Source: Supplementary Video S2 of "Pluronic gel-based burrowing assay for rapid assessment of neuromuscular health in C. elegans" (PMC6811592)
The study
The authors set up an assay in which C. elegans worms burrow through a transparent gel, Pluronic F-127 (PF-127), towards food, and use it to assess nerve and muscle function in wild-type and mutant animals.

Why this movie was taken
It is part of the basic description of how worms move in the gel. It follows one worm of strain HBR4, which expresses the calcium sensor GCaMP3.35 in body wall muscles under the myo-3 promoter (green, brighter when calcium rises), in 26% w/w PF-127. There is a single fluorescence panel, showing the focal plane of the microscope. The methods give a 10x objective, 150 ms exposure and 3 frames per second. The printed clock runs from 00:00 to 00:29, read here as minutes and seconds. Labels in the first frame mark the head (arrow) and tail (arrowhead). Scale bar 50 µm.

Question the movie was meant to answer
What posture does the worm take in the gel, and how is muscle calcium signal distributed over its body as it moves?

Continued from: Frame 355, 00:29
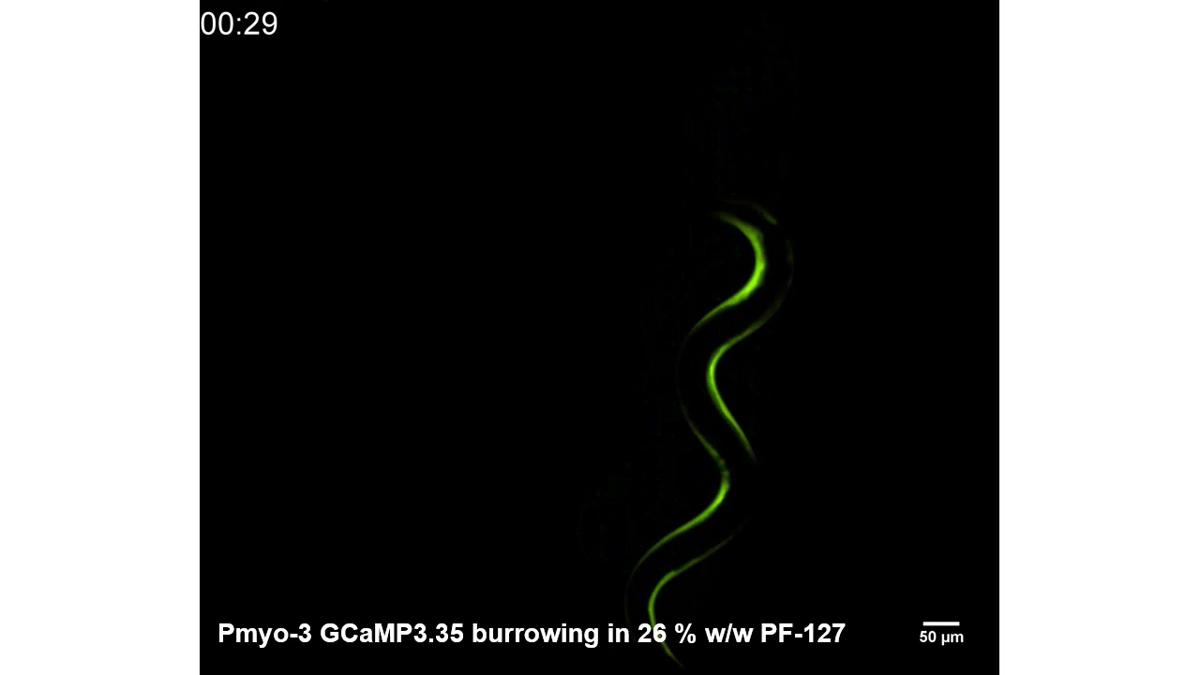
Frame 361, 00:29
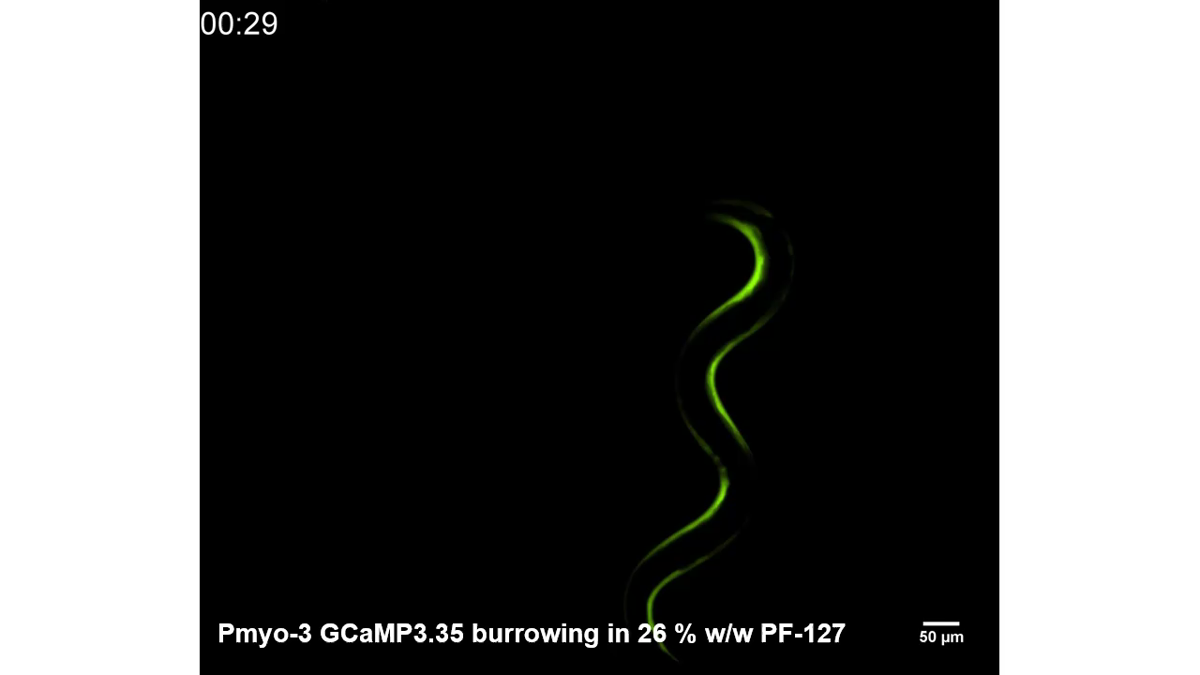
The worm ends the movie still in its eighth bend, with no completed head reversal. Over this fraction of a second the posture is nearly unchanged: the head curls slightly further, the seventh bend drifts tailward by less than 10 µm, and the notched stretch stays dim at the headward edge of the sixth bend's apex. The faint outer head strip is now visible a little nearer the tip but is no brighter, so it does not show the next switch. The current half-cycle has therefore lasted at least about 5 s, longer than the 4 s ones in the middle of the movie.

GCaMP3.35 remains highest along the concave muscle of each visible bend and faint opposite it. Across the movie, the worm alternates contraction between its flanks, and the same muscle appears to brighten and dim as it threads through bends largely held by the gel. That supports a head-to-tail wave of excitation. The signal peak also lies consistently about 25 µm tailward of each bend's apex, which muscle shortening alone would not produce, although shortening and focus still affect brightness. The rear, blurred at first, has shown the same alternation since it came into focus.

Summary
The worm burrows by contracting opposite flanks in turn, probably through motor neurons that excite muscle on one side while inhibiting the other. At 00:00 it holds a tight S, probably also bent in depth, with GCaMP3.35 brightest in the concave muscle of each in-focus bend. The head then switches sides six times: its outer muscle lights at about 00:02, 00:08, 00:12, 00:16, 00:20 and 00:24–00:25, and the tip then curls that way to begin a new bend. Half-cycles last about 6, 4, 4, 4 and 5 s, and the last is unfinished after at least 5 s.

Older bends stay roughly in place while the body slides through them, so the gel probably acts as a foothold, with some slip. Recognisable muscle stretches brighten as they approach a bend's apex and dim as they leave headward (00:09–00:11, 00:17–00:21, 00:25–00:29), which supports a head-to-tail wave of excitation. Shared body shifts around 00:18–00:19 and 00:27–00:29 are most likely stage recentring.

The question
The movie answers this clearly for the in-focus body. The worm starts in what is probably a three-dimensional posture: a tight S whose rear is blurred and whose visible length is only about 0.5 mm. As it advances, the rear sharpens between about 00:13 and 00:16, and from then about 0.8 mm is visible as a sinuous, nearly planar body with a tapered end. Muscle calcium signal is highest along the concave side of each bend and faint on the convex side, so bright bands alternate between flanks, including in the rear once it is in focus. Both flanks carry some signal between bends and in the neck during head switches. Calcium in the blurred rear is unknown before about 00:13. There is no calcium-insensitive marker here, so shortening could exaggerate the contrast; in crawling and swimming worms, calcium-insensitive GFP or RFP in the same muscle changed little with bending (PMC4277086).

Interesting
1. Calcium leads bending. In mid-body bends the signal is centred about 25 µm tailward of the apex, in muscle that has yet to reach full curvature, roughly 25° of the cycle. Other work found activation leading curvature by about 50° after sensor correction, in both swimming and crawling, and showed that proprioception could suffice to produce it (PMC4277086). This worm suggests the lead survives in stiff gel. Moderate to high confidence for the lead itself, from one worm. Measure it with a reference marker at several gel concentrations.

2. The bends become shallower. At matched points of the head cycle, the first full bend behind the head is about 130 µm deep at 00:11, 105 µm at 00:19 and 80 µm at 00:29, while wavelength barely changes (about 285–300 µm). The rhythm does not speed up steadily, so this is not a general quickening. The worm may be adapting to load, or the bending plane may be rotating. Moderate confidence that the projected depth falls, low for the cause. Volumetric imaging of many worms, including proprioceptive mutants, would test this.

3. The old neck side stays partly lit as the new side brightens (00:09, 00:17, 00:21). Brief co-activation could stiffen the head for pushing, but sensor lag is a strong alternative: a related sensor, GCaMP3, decays over about 0.5–1.6 s in worm muscle (PMC4277086). Low confidence. Compare GABA-deficient *unc-25* mutants, using a faster sensor and a reference marker.

